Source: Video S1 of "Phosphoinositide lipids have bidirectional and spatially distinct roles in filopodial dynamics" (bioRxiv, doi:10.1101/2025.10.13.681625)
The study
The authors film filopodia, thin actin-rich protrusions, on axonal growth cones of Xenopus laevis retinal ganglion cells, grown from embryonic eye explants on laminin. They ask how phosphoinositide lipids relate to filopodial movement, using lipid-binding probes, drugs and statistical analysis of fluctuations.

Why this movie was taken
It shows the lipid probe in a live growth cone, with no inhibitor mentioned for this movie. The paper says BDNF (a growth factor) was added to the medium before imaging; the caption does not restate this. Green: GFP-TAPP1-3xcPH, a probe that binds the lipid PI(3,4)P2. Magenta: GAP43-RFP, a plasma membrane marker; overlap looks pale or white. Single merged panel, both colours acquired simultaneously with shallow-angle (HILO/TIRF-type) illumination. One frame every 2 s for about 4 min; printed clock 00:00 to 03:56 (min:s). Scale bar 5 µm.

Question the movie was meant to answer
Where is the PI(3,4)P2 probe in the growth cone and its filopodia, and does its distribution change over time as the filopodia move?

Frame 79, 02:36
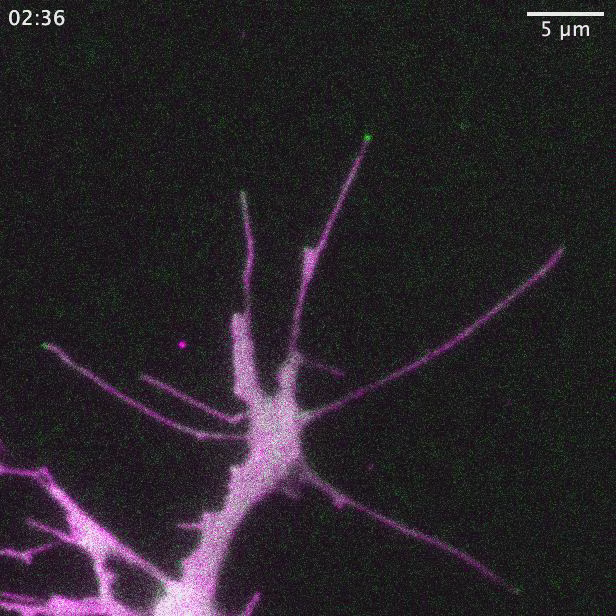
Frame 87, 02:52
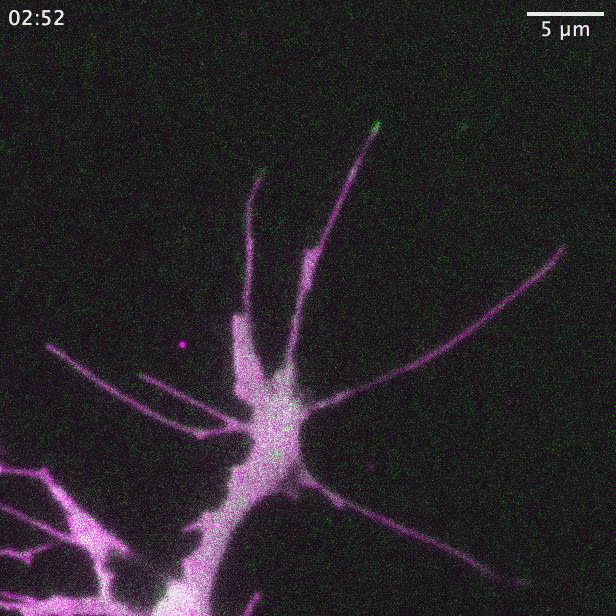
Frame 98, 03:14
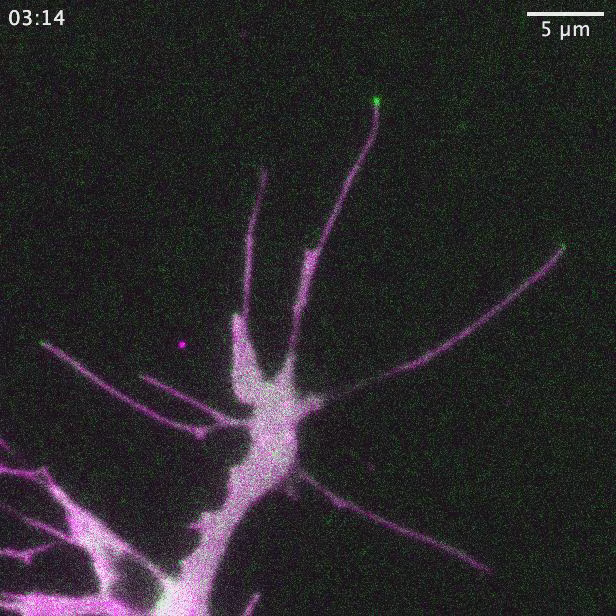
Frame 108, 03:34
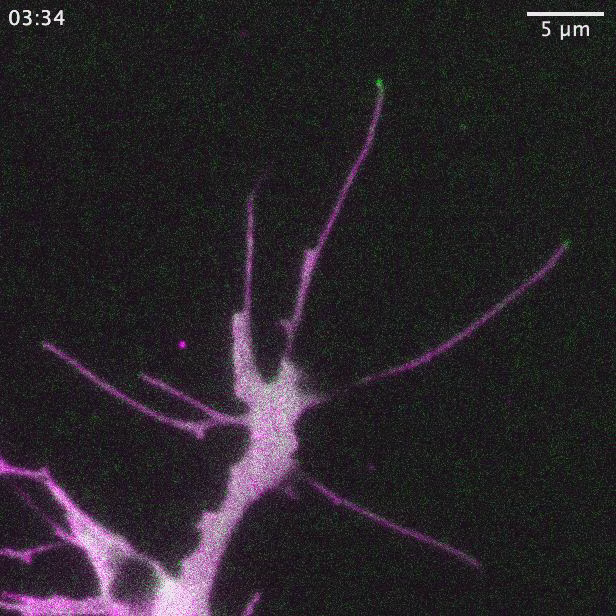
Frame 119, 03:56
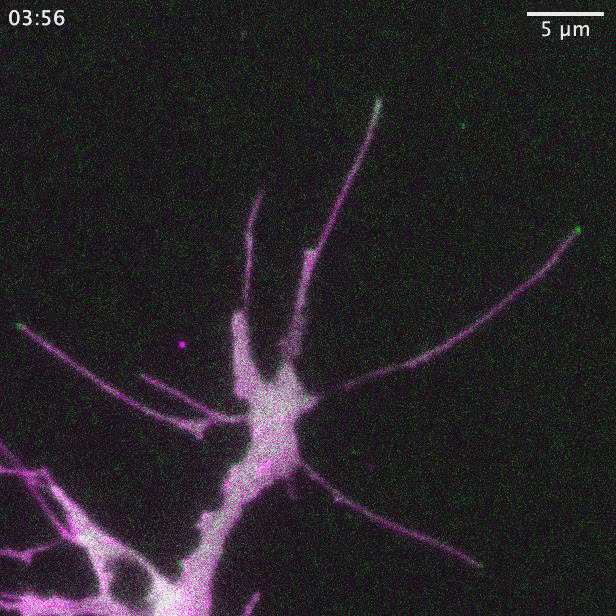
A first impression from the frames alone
A membrane bulge leaves the leading filopodium's swelling, drifts toward the growth cone, slows and swells while the tip stays extended. Seen: the 'bud' in my notes is not a fixed branch site. A bulge just below the swelling at 03:14 lies progressively nearer the growth cone at 03:22, 03:28, 03:34, 03:42 and 03:48. It covers roughly 2 µm in 34 s (about 4 µm/min, faster at first, about 2-3 µm/min later). It is largest at 03:48, then looks like a diffuse, widened shaft by 03:56. The swelling it seems to come from stays in place, and the tip still advances until 03:34. Established: actin bundles flow rearward in filopodia, and membrane packets and cargo can ride on them. Inference: the bulge may report rearward flow that is otherwise unlabelled here, with slowing and swelling where it meets the growth cone edge. A side veil whose attachment slides is an alternative.

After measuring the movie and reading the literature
Membrane bulge rides backward along a nerve-cell filopodium
In one filmed nerve growth cone, a small widening of the membrane slides backward along a finger-like protrusion at about 3 µm per minute and twice flares sideways, while fainter marks on this finger and three neighbours also move backward, which fits, but does not prove, carriage by the known rearward flow of actin.

What cannot be tested here comes first: actin is unlabelled, and no drug movie has the needed time resolution. Video S2, with latrunculin, splits 6 to 6 between rearward and forward windows, before and after drug. At 7.5 s sampling and changing focus it can neither support nor fairly refute the idea.

What is seen: in one filopodium of one growth cone, kymographs of every frame show one continuous rearward ridge rather than fixed buds. Its edge moves 2.0 µm in frames 98-117, about 3 µm/min, while the swelling's distal edge stays put. Stage drift is negligible.

Three details of the first reading change. The event begins earlier: the edge is trackable from frame 79, and by eye the swelling lengthens rearward from about frames 65-70. Lasting slowing is not established: speed dips at frames 104-113, but the width peak then moves faster as the shape broadens. And it flares twice: a left spike around frame 103 subsides, then a broader veil opens, widest at frame 117. The first flare lies about 3 µm short of the growth-cone edge, so arrival there is not needed.

If the bulge reports flow, other marks should move likewise. In a slope search tested against shuffled frames, 11 of 12 windows on three other filopodia are rearward, mostly at 2-4 µm/min; a fourth, badly traced, gives 3 of 4 with weak ratios. On the leading filopodium the proximal shaft is rearward in 6 of 6 overlapping windows, but distal red is only weakly directional in three of four and one of three distal green windows favours forward motion.

Ordinary retrograde actin flow is the best explanation, at about 70%, as inference. Fixed buds keep about 10%, because the width peak pauses at frames 106-112 and then jumps, although the edge does not. Passive membrane flow keeps about 12%.

The source paper does not report this in the text read or in Figures 1, 3 and 4; Figure 2 and SI Figures 1-2 were read by legend only. The nearest paper opened shows an integrin-linked bead riding rearward on a filopodium (PMC8960877), and growth-cone filopodial retrograde flow is established. What is left as new is a native membrane bulge that flares sideways while travelling: one event, two flares. I did not find that in print, but my search covered open titles and abstracts only, and papers were opened at passages.

Imaging actin speckles with membrane at 2 s, then inhibiting myosin II, would decide it: bulge and speckles should share a speed and slow together.

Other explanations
1. Separate side buds at fixed points: about 10%. FOR: two flares with a narrow phase between (frames 109-112), and the width peak stays at y=321-324 for frames 106-112, then jumps to 333 at 113. AGAINST: the proximal edge is continuous, 326-335 over frames 106-113. A new flare on the same moving site fits the favoured view.
2. Passive membrane flow or a tension (pearling-type) instability without actin carriage: about 12%. FOR: only membrane and lipid labels are seen; total red in swelling plus shaft is not constant (92,000 to 130,000). AGAINST: mostly one-way motion on four filopodia.
3. Internal vesicle moved by a motor: about 5%. FOR: rearward cargo is known. AGAINST: it becomes a spike and a veil wider than the shaft.
4. Travelling helical kink: about 2%. AGAINST: no obvious bend at the ridge by eye.
5. Artefact: about 1%. FOR: two brief background rises (about frames 63-69 and 95-99) overlap in time with the start of lengthening and the first reader's 03:14; my earlier statement that they do not coincide was wrong. AGAINST: background was subtracted per frame, and the edge moves steadily through frames 79-94, between the rises.

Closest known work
All opened at passages, none in full.
NEAREST: PMC8960877: actin shafts spin and flow rearward; a side bead linked through integrin moves tip to body at 150 ± 131 nm/s. Same: something linked to the membrane is carried rearward along a filopodium. Differs: tethers on HEK293T and MCF7 cells, external bead, faster mean.
LEFT AS NEW: a native membrane bulge moving this way on a growth-cone filopodium and flaring sideways twice (one event).
PMC9068697: hippocampal growth-cone filopodia with retrograde flow, kinks and waves at cofilin-rich bases. Differs: actin bends, not membrane widening.
PMC4167701: fibroblast shaft adhesions elongate rearward. Same: fixed site whose proximal side grows rearward. Differs: integrin label, no travelling bulge.
PMC3281045: growth-cone retrograde flow by kymograph; no shaft bulges in the passages read.
PMC2910478: whole filopodia moving rearward.
PMC11006392: same lab; TOCA-1 puncta mobile in shafts.
PMC5626553: filopodia tracking method.

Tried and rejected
Corridor streak tracking (which also stopped with an error before its mass estimate) imposes a slope, so it is not main evidence; its late-bulge value, 5.2 µm/min, also shows no slowing. Edge points at frames 118-119 jump to y=323-325 as the veil has two edges; not used. Mass transfer: swelling red falls from about 59,500 (frames 80-90) to 46,600 (116-119) while the shaft rises from 64,200 to 83,700; but swelling plus shaft is not conserved and the growth-cone body dims from 130 to 118, so release of membrane is not shown. Green patch leaving the tip: 6.7 µm/min by corridor, 3.7 by slope search; methods disagree. The first neighbour traces were misplaced by 43 px and redone; the misplaced run is not evidence. Video S2: 6 of 12 windows rearward.

